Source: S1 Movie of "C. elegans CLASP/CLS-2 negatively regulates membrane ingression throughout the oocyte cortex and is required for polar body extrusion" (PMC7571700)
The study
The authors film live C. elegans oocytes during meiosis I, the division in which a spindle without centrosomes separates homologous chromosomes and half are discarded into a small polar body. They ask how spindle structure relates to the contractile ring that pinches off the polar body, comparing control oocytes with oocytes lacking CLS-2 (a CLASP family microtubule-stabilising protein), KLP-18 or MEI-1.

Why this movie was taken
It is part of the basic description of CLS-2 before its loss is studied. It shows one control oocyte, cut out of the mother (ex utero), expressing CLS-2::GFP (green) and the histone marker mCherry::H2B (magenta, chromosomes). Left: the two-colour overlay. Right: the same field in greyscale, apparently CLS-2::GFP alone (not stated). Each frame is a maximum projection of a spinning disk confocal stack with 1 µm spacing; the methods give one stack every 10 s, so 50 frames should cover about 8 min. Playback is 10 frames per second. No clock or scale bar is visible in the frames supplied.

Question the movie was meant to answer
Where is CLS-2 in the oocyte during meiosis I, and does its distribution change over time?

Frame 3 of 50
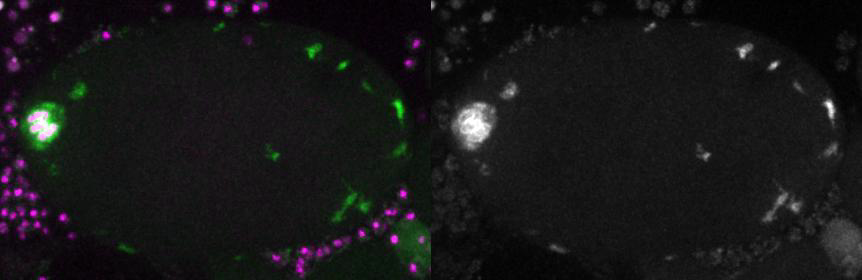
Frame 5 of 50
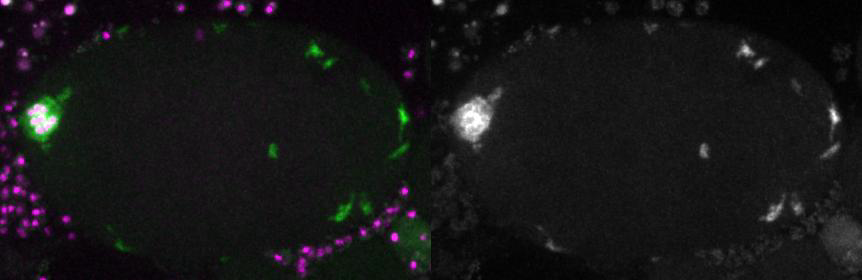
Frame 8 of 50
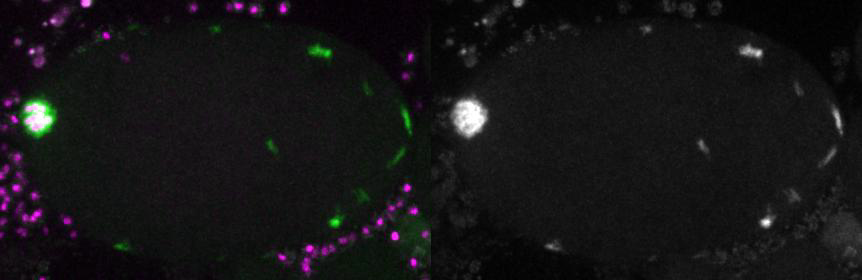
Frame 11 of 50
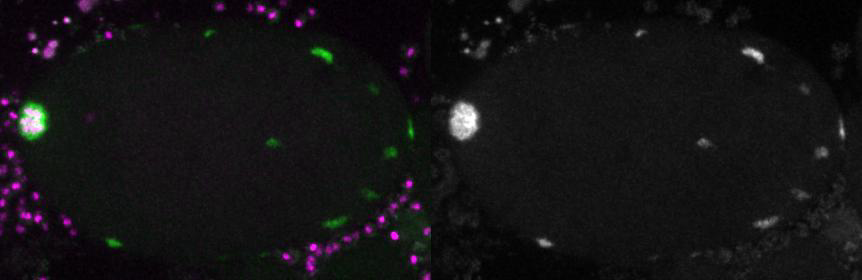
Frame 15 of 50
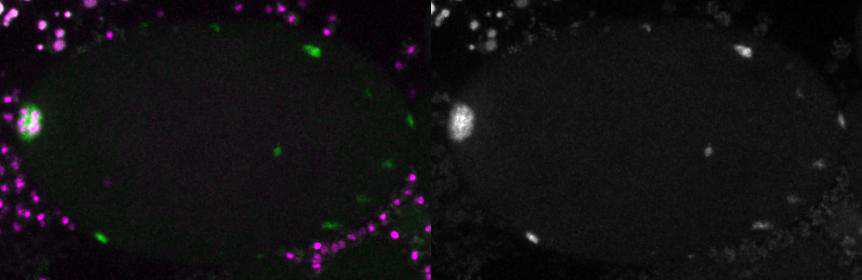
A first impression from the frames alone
One faint chromatin body makes almost a full one-way lap of the oocyte, passing the meiotic spindle just before anaphase. Seen: the body starts on the upper side (frames 2-3) and passes within a few chromosome-widths of the spindle (about frames 10-13). It then runs along the lower side (15-28), round the far end (33-38), and back along the upper side toward the spindle end (40-50). It keeps one rotational sense on a track inset from the cortex. It slows at about frames 24-28 and 47-50. The notes saw only a short stretch and called it a crawling sperm. Inference: a sperm crawling on the surface remains likely. Paternal chromatin carried by meiotic cytoplasmic streaming would also circulate inside the outline, and no other clear candidate for paternal DNA is visible. Fertilised C. elegans oocytes are known to stream during meiosis and to need sperm DNA kept away from the spindle. If the body is internal, it passed a CLS-2-rich spindle without capture and while that spindle was taking up or had just taken up nearby CLS-2 assemblies.

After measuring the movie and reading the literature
A lone DNA speck circles the dividing egg
In a worm egg finishing its first meiotic division, one faint DNA-containing speck travels a little more than once round the egg in about eight minutes, coming within roughly 7 micrometres (in projection) of the mother's chromosomes; it is probably the father's DNA carried by flowing cytoplasm, but no depth was recorded in the movie and a sperm crawling outside is not excluded.

What could not be tested comes first: the movie is a projection, so depth is unknown, and no independent flow could be measured. Whether the speck is inside the oocyte is inference.

The speck itself is real. It carries mCherry::H2B, has no detectable CLS-2 and is tracked in all 50 frames at 13-fold noise or better. It turns 422 degrees over 135 um at a median 18 um/min, with a near-stop at frames 24-27. Its nearest projected distance to maternal chromatin is 6.9 um at frame 11, shortly before the chromosomes visibly separate.

How often? Among ten ex utero oocytes in four movies, two show just over a lap (S1 and s043 oocyte 3), one shows a partial arc (s044 oocyte 3) and seven show no circling body that I identified, two of those untracked. The s043 lap is 403 degrees in the opposite sense with no back-step, weak at frames 21-22, and it bends round the inner side of the spindle. The s044 track breaks repeatedly. In utero S2 shows no lap.

Opening the supplementary figures changed one conclusion. The captions make s043 a cls-2 mutant and s044 a control, but s044 oocytes match S16 and S17 Figs (cls-2), while s043 shows clean chromosome separation and resembles S15 Fig (control). I therefore drop the suggestion that a full lap occurs without CLS-2.

Paternal chromatin carried by long-axis streaming fits best, at about 60-65%: one circling body per positive oocyte, one sense, an inset path that skirts the spindle, and specks lying over other oocytes that stay nearly still. Steady brightness and width in S1 disfavour a path over a rounded surface. Several results go the other way: the seven negative oocytes, S1's dimness, CLS-2 patches that do not circulate, a weak dimming where the path is most inset, and an s043 body no dimmer than one of two fixed specks. A sperm crawling round the rim of the oocyte's contact with the glass, about 35%, would explain these.

Streaming of sperm contents, including long-axis rotation, is published (PMC11288632). Its 15 controls never came closer than 18 um, centre to centre. If internal, the completed lap and closeness without capture are what is left as new. The source paper shows the speck unlabelled in Fig 2A and, in the parts I read, does not discuss it.

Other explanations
1) Sperm crawling on the oocyte or along the rim of its contact with the glass, about 35%. For: many sperm surround the oocytes; a contact rim could give a smooth inset ellipse at one depth; dim and slightly wide fits the edge of a 16 or 21 um stack; both rotational senses occur; in s043 oocyte 3 the body is as bright and nearly as narrow as a fixed speck (median peak 96 vs 84 and 201, FWHM 7.4 vs 6.6 and 7.0 px), so nothing marks it as deeper. Against: on an ellipsoid its height would vary about 4-13 um along S1's track, yet brightness CV is 0.21 and width does not follow radius (rho -0.07, p 0.61). Weak evidence, because it assumes an unflattened oocyte.
2) Debris or autofluorescent granule, under 5%: no green signal, unlike the white granules outside, and sperm-nucleus size.
3) Noise, drift or tracking artefact: excluded for S1 (contrast at least 13-fold; neighbours do not move with it).

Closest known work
PMC11288632 (eLife 2024, passages opened) is nearest. Same: sperm contents stream in C. elegans zygotes during meiosis; its Fig 5A legend defines jostling, short-axis and long-axis rotation. Different: in 15 control sequences the closest centre-to-centre approach was 18 um, and streaming was most commonly jostling, short-axis, or long-axis turning away before halfway; in mei-1(RNAi), approach within 5.5 um ended in capture in 12 of 12. Left as new, if the body is internal: just over a full long-axis lap with an approach of about 7 um (projected, to chromatin edge) without capture. The two distances are not measured the same way. PMC4966953 (passages opened): later myosin-driven streaming, about 0.1 um/s, a different flow. PMC10979973: preprint of the eLife paper, listing only. Panzica 2017, Kimura 2017, Kimura & Kimura 2020: cited there, not found by search, not read.

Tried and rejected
Flow by texture correlation: inconsistent peaks of either sign, no positive control; uninformative. CLS-2 patches as flow markers: not circulating (centre patch within about 15 px; a lower-left patch drifts 17 px leftwards, against the body's local direction); counts weakly against flow but patches may be cortex-anchored. Height from outline: suggestive only. S2 automatic track jumps to noise after frame 103; no speed taken. s044 oocyte 3: above local null at frames 11-17, at or below it at 8, 10, 18, 21 and 24-27, so the join to the later lower-left body is unproven. A check steps, angles and brightness mix fixed specks with the body and are replaced by a check. A check's chromatin distances (29-35 px at frames 26, 28, 29; zero at 27) are not used as a measured approach, because the threshold mask can include the body or nearby sperm. A check, a repeat with s043 oocytes 1 and 2, returned no output, so those two remain untracked.

